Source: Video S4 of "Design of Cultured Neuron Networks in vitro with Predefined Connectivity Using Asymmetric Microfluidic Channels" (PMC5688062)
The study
The authors plate primary hippocampal neurons from embryonic (E18) mice in two chambers, called Source and Target, of a PDMS microfluidic chip. The chambers are joined by microchannels made of asymmetric segments (triangles, zig-zags or spines) separated by narrow bottlenecks. They test how channel shape affects the direction of neurite growth and of spiking activity.

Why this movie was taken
It is one of the example time-lapses of neurite growth in the channels. Phase contrast, no fluorescent marker, ×20 objective, wild-type or other genotype not stated. Single panel: a row of triangular segments with bright walls, tips pointing right. In the paper's layout Source is to the left and Target to the right; this is inferred here, as the frames carry no labels. Images were acquired every 20 min during the first 10 days in culture; the exact days and the interval between movie frames are not stated. No scale bar; the exact segment size is not stated.

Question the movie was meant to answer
How do neurites in these segments grow over time, in which directions, and how do they behave at walls, bottlenecks and other neurites?

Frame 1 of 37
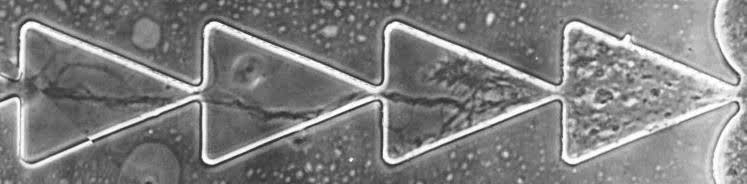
The system is a population of embryonic mouse hippocampal neurons whose neurites grow through a microchannel. Each neurite is extended by its growth cone, where actin drives exploration and adhesion while microtubules stabilise the advance behind it. Growth cones in culture often follow edges and other neurites, so channel shape can steer them. In these triangles, neurites travelling from the inferred Source side should be funnelled along converging walls into the next bottleneck. Those coming from Target should emerge at a tip and meet the wide base, where corners can trap or turn them. The movie tests whether that asymmetry biases growth.

Outgrowth is already well advanced. Neurites form dark, probably fasciculated bundles through the first two triangles and across their shared bottleneck; in the second, the bundle meets a sloping wall and follows it to the tip. In the third, it continues into a dense, branched arbor toward the tip. At the first triangle's entrance, finer processes splay from a dark, spread structure, possibly growth cones or a flattened cell. The fourth triangle holds mottled material whose identity is unclear, perhaps cells, debris or dense processes.

One frame cannot give polarity: the arbor could be Source axons spreading out or Target neurites converging. Axons and dendrites cannot be distinguished without markers.

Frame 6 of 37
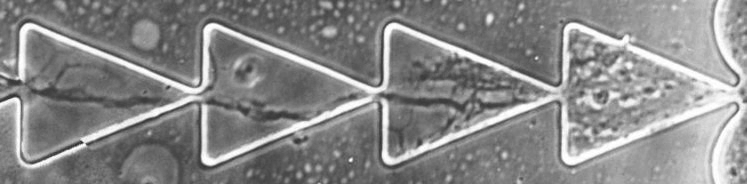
Two neurite populations now seem to be growing past each other in the third triangle. The upper brush advances away from the tip: its ragged front creeps toward the base while its strands trail back toward the tip bottleneck. This favours neurites entering from the inferred Target side, although retrograde branching of Source axons is not excluded. The front stays in open space rather than following the base wall, so the neurites are probably adhering to one another and the substrate as their growth cones explore.

Meanwhile the central bundle becomes thick and continuous beyond the branched crossing, early in the interval, and reaches toward the tip. Further axons have probably grown along pioneers already there, or loose fibres have zipped together. Fine processes bridge the brush and the bundle, but contact does not show synapses.

At the first triangle's entrance, the spread structure gives way to a bundle continuous with the bottleneck, which fits growth cones or loose processes consolidating better than a stationary flattened cell.

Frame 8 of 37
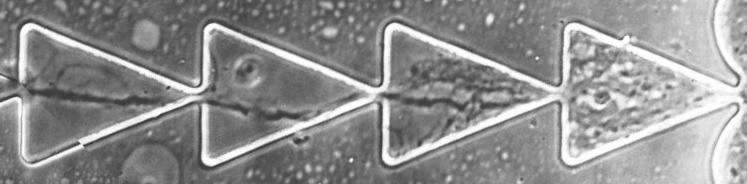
The main axon bundle is tightening rather than extending. Just inside the first triangle's entrance, two strands that enclosed a small gap close together by the middle of the interval, then form one thicker, straighter cable. This looks like zippering: adhesion between axons enlarges their contact. In cultured olfactory axons, tension opposes this and favours unzippering (PMC5478281), so a fall in tension could help the strands close. Newly arriving axons could also thicken the cable, but no growth cone can be followed along it. In the second triangle the cable does not smooth. A step with a pale stretch persists in it just before the sloping wall, while a short side process above the step shrinks, so tightening is local rather than shared along the whole cable.

The fine arched processes beside the first bundle stay separate, probably held by their own substrate adhesions.

In the third triangle, the upper brush's front shows little net advance, and its cross-links persist. A thin process now slants from the front to the central bundle near the base bottleneck. It could be a brush neurite reaching the bundle or a branch leaving it, so neither the pause nor this contact settles a Target origin.

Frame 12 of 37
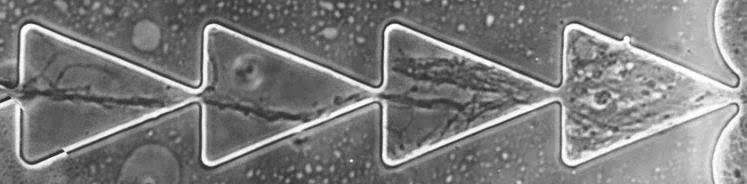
The upper neurite brush in the third triangle resumes growth toward the base, so its earlier stall was a pause. The front advances mainly early in the interval and nearly reaches the base wall; its strands then look denser and better aligned toward the tip bottleneck, partly because focus improves. This strengthens the case for neurites entering from the inferred Target side. The base is not a complete barrier to them: a strand carrying dark swellings slants from the brush's leading edge to the central bundle at the mouth of the base bottleneck, and is present from early in the interval to its end. It could be a Target neurite using the bundle as a track toward the opening, or a side branch of the bundle joining the brush.

In the first triangle, the cable partly splits: a slit opens along its upper edge, then lengthens as a thin strand separates. Axon zippering here is therefore reversible, probably because tension or a pulling side branch overcomes axon-axon adhesion, as in cultured olfactory axons (PMC5478281).

The second triangle's bundle becomes continuous again across its step. Toward the tip it gains small dark swellings that stand clear of the wall, which fits new side processes or material on that stretch. Fibrous texture in the fourth triangle suggests that at least some of its mottled material is neurites.

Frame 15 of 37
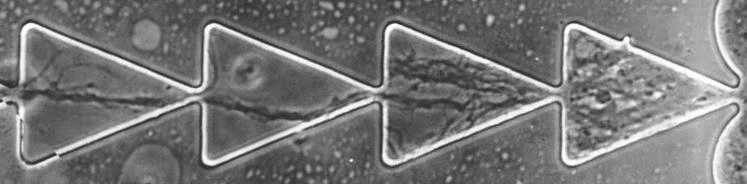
The brush of probable Target neurites in the third triangle has now met the base wall, where most of it stops. Its strands touch the wall early in the interval and stay there, while a few processes splay toward the upper corner. Growth cones there are probably sampling sideways along an edge they cannot cross. Below the front, however, the slanting strand with its dark swelling still joins the brush's lower edge to the central bundle at the bottleneck mouth. The wall therefore holds back the broad front, but at least one process links the brush to the way out. Whether it grew from the brush or from the bundle, and whether it passes through, cannot be seen.

The main cable keeps its course through the first two triangles. In the second, a dark swelling on the tip side of the cable persists and stands away from the wall, probably a side process or varicosity. A side branch with a swollen end also stands off the first triangle's cable.

In the fourth triangle the mesh looks more fibrous and runs toward the tip, supporting dense neurites. The small dark body near that tip stays in place, so it is probably a varicosity, an attached cell fragment or debris rather than an advancing growth cone.

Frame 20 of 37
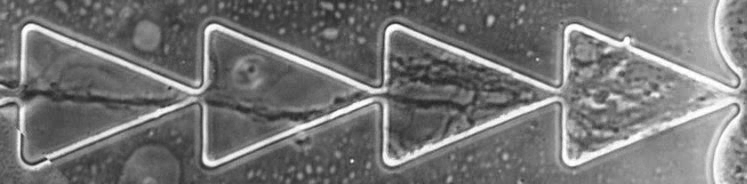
The probable Target neurites in the third triangle are filling in behind the base wall and also gathering on its opening. Their strands first run as fairly separate, parallel fibres, then look thicker and cross-linked, though focus softens at the same time. The slanting strand with the swelling disappears from its old place by the middle of the interval. A fibre from the brush's lower edge then curves down into the bottleneck mouth, where the central bundle also passes. Most growth cones are probably still blocked by the wall, while those at the lower edge can follow the bundle toward the opening. The ends cannot be resolved, so passage through it is not proven.

In the second triangle, just beyond that bottleneck, the dark swelling on the cable enlarges and the stretch beside it thickens. Neurites emerging from the third triangle could explain this, but so could added Source axons. A fine process also begins to show between the cable and the upper wall, where sharper earlier frames had only a short stub beside the cable. It is probably a new side branch.

In the first triangle, the fine arched processes fade while the cable stays in place; softening focus probably explains this. In the fourth, the dark body near the tip remains stationary, again arguing against an advancing growth cone.

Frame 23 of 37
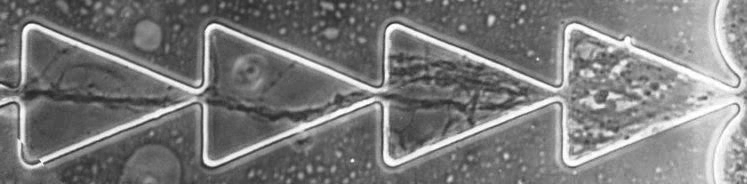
The second triangle's cable has put out a side branch that now spans to the upper wall. The thin oblique process darkens and reaches the wall with a dark spot at its end by the middle of the interval. This is real growth rather than a gain in focus, because the branch was missing from earlier, sharper frames. A growth cone probably led it, and it leaves the cable at an angle, so not every neurite here follows the bundle. The swelling on the tip side of this cable also stays prominent.

The probable Target neurites in the third triangle mostly consolidate. Toward the tip, the gaps between the upper brush and the central bundle narrow, and by the end the strands run straighter into the bottleneck. Adhesion between neurites can produce such zippering. At the base the broad front still meets the wall, but strands from its lower edge fan toward the bottleneck mouth beside the central bundle, so blockage is incomplete.

In the first triangle, the fine arched processes reappear along the same course, and a side process toward the upper wall becomes clearer. The earlier fading was therefore probably largely a focus effect, not withdrawal or merging with the bundle. The gaps in the fourth triangle's mesh rearrange modestly, suggesting local remodelling around fixed dark bodies.

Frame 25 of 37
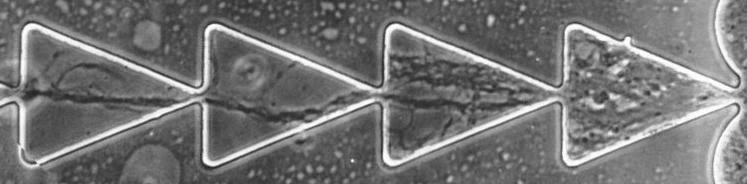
The neurites keep remodelling along established routes, and the arched process in the first triangle starts to thicken. Its crest and far limb become darker and more continuous along the old course. Equally sharp earlier frames showed only a faint line there, so focus alone does not account for it. A second neurite probably grows along the first, using it as a track, although swelling of the original process is also possible.

In the third triangle, the central bundle and the upper brush separate a little: pale gaps open between them and are bounded by fine cross-links, while the steep process crossing the bundle becomes shorter and less distinct. The consolidation in the last note was therefore at least partly reversible, probably because neurite-neurite adhesion competes with tension and with attachment to the substrate. The brush still ends at the base wall, apart from the strands near the bottleneck.

In the second triangle, pale gaps appear between the cable and the sloping wall on the tip side, so the cable no longer hugs the wall along its whole length there.

The fourth triangle opens directly into the inferred Target chamber, so its dense mesh fits heavy neurite entry from that side. The dark body near its tip stays put.

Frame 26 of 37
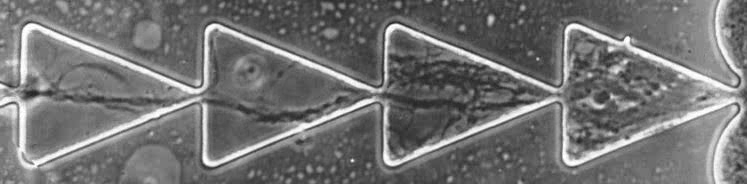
The arched process in the first triangle continues to thicken over this single step. Its far limb, running down from the crest toward the cable, stands out more strongly from its surroundings than before. This fits a neurite extending along the older process toward the tip, although its growth cone cannot be picked out.

The third triangle's brush of probable Target neurites looks more looped and cross-linked above the central bundle. Its fibres still converge on the tip bottleneck, and its broad front still ends at the base wall. Side contacts probably form and release as neurites adhere and pull on one another, so the brush can reorganise without advancing, but the change over one step is small.

The first triangle's cable looks paler and more uneven, with a dark swelling beside the entrance bottleneck. The illumination changes here, brighter over the first triangle and darker over the third, so neither this paleness nor the brush's added darkness is evidence of lost or gained neurites. In the second triangle the cable shows a step before it nears the sloping wall, where its strands no longer line up; the bundle may be starting to loosen there. No retraction or breakage is evident.

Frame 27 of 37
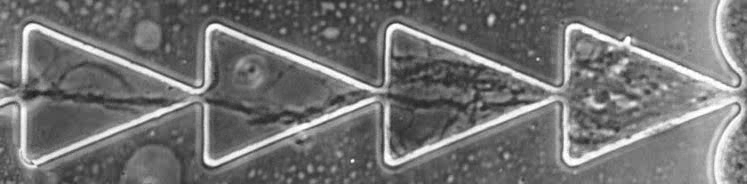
The second triangle's cable is coming apart, which is the clearest change over this step. Where it nears the sloping wall it now divides into two strands with pale gaps between them. The lower strand has a blunt end that projects below the upper one, toward the Source side. Either a fascicle is peeling away, as tension or a pulling side process overcomes axon-axon adhesion, or a neurite is growing along the cable toward Source and this is its leading end. One step cannot separate the two.

In the first triangle, the cable is again dark and nearly continuous from the entrance bottleneck onward as the illumination returns, so its paleness in the last note was not loosening. The arched process does not fade with that return: its far limb stays dark and now reaches nearly to the cable, though focus is softer. This supports real thickening or extension of a neurite along the arch.

In the third triangle, the probable Target neurites look more compact, with the fine loops merging into thicker strands, but defocus could blur neighbouring fibres together. The front still meets the base wall.

In the fourth triangle, the mesh's altered texture is weak evidence of remodelling, since refractile bodies there change brightness with focus.

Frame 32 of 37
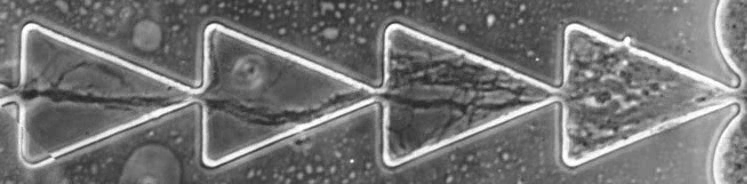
The second triangle's cable separates into two strands, and the lower one lengthens toward the Source side. Early in the interval its free end is forked, like a small growth cone, and lies just below the upper strand. The end then shifts toward the entrance bottleneck by roughly one-tenth of a triangle's length, until the lower strand joins the rest of the cable near the entrance. A neurite growing backward along the bundle, possibly from Target, fits the forked end and its direction. Progressive unzippering of a fascicle would also move the end this way.

The first triangle does the reverse near its entrance. A thin strand along the cable's upper edge stands apart, then its slit closes, which fits renewed zippering by axon-axon adhesion. Nearer the tip the same cable opens into several strands, so bundling and splitting go on along one cable at once. The arched process stays dark, and its far limb is seen to rejoin the cable.

The probable Target neurites run nearly parallel mid-interval, then open into a looped, cross-linked net. Their contacts therefore still seem labile, and most of the front remains at the base wall.

The pale patch spreading from the first triangle's empty lower corner reverses the wall contrast and has a sharp edge, so it is probably a gas pocket rather than a spreading cell; it does not reach the neurites.

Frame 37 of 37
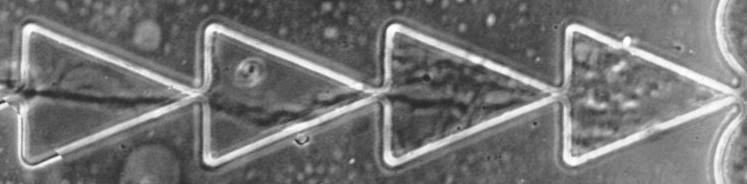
The neurites end the movie on the routes they already held, with no clear growth, retraction or breakage. The first triangle's cable merges from paired strands near its tip into one smooth, dark line, and the second triangle's two strands become hard to separate. Fine fibres in the third triangle thicken together at the same time, the fourth triangle's mesh turns into pale patches, and the wall halos change, so a progressive focus shift explains this better than zippering or mass loss of neurites. The arched process and the second triangle's oblique branch fade along their courses for probably the same reason. The small dark body appearing in the upper brush is not safely a varicosity, since similar specks appear outside the channel.

The lasting pattern is more telling: a bundle runs through consecutive bottlenecks along converging walls, while most of the probable Target brush stays at the third triangle's base wall. This fits easier passage from Source to Target, but not one-way passage. If the brush came from Target, its neurites had already crossed the fourth triangle's base bottleneck, and strands from its lower edge had reached the next one. The bundle's polarity is unproven, and it could contain axons from both chambers.

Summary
Embryonic hippocampal neurons extend neurites through growth cones, which probably follow walls, substrate and other neurites. In this channel the neurites form two arrangements. A cable already runs through the first two triangles at frame 1, bends along a converging wall in the second, and by frame 6 continues as a thick bundle in the third. A looser brush in the third triangle, probably Target neurites, advances from the tip toward the base over frames 1–6, pauses by frame 8, and reaches the base wall by about frame 13. Most of it stays there, but a strand with swellings links its lower edge to the cable at the bottleneck mouth (frames 9–16), and other strands converge on that opening later (frames 18–25). Growth continues after the brush is stopped: a side branch reaches the second triangle's upper wall (frames 19–23), the arched process thickens (frames 24–30), and the second triangle's cable splits while a lower strand's forked end shifts toward Source (frames 27–31). The cable also zips and unzips. The fading and merging after frame 32 are largely defocus. The interval between movie frames is unstated, so these times cannot be converted to hours.

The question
The movie answers it partly. Neurites appear to grow in both directions. The brush grows toward the base, probably from Target, and its broad front is stopped by the base wall from about frame 13, while a few strands reach the bottleneck mouth beside the cable. The block is therefore partial; a Target brush in the third triangle must also have crossed the fourth triangle's base bottleneck already. The cable passes through consecutive bottlenecks and bends along a converging wall (frames 1–37). Neurites bundle, separate and branch on contact with one another. In Video S3 of the same study, similar triangles show neurites from the right-hand chamber filling the last triangle up to its base wall while a thin cable arrives through the bottlenecks from the left. Asymmetric channels of this kind are reported to carry activity mainly from Source to Target (PMC10146337). The pattern here fits easier, not exclusive, Source-to-Target passage. However, the cable was in place before the movie began, and one channel without origin labels or a symmetric control cannot measure a bias.

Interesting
First, strands of the cable separate and close again (first triangle, frames 8, 12 and 31; second triangle, frames 27–33), so bundling seems reversible. In olfactory axons, adhesion drives zippering and tension opposes it (PMC5478281). I am moderately confident, because focus also varies. Blocking NCAM or L1, or lowering axon tension with low-dose cytochalasin, while imaging membrane-labelled axons at constant focus would test this.

Second, the cable may be a track that lets Target neurites around the trap. Brush strands meet it at the bottleneck mouth (frames 9–25), the cable thickens just beyond (frames 12–27), and a forked end later shifts toward Source (frames 27–31). Confidence is low, since branches from the cable or unzippering could look the same. Labelling each chamber's neurons a different colour, with Tau and MAP2 staining, would test it.

Third, the arched process keeps a curved course through open space (frames 1–37) rather than straightening as a taut, free fibre would, even while it thickens (frames 24–30). It is probably anchored along its length, and a later neurite probably followed it. I am fairly sure of the curve and the thickening but not of the anchoring, which laser cutting and adhesion-site imaging could test.

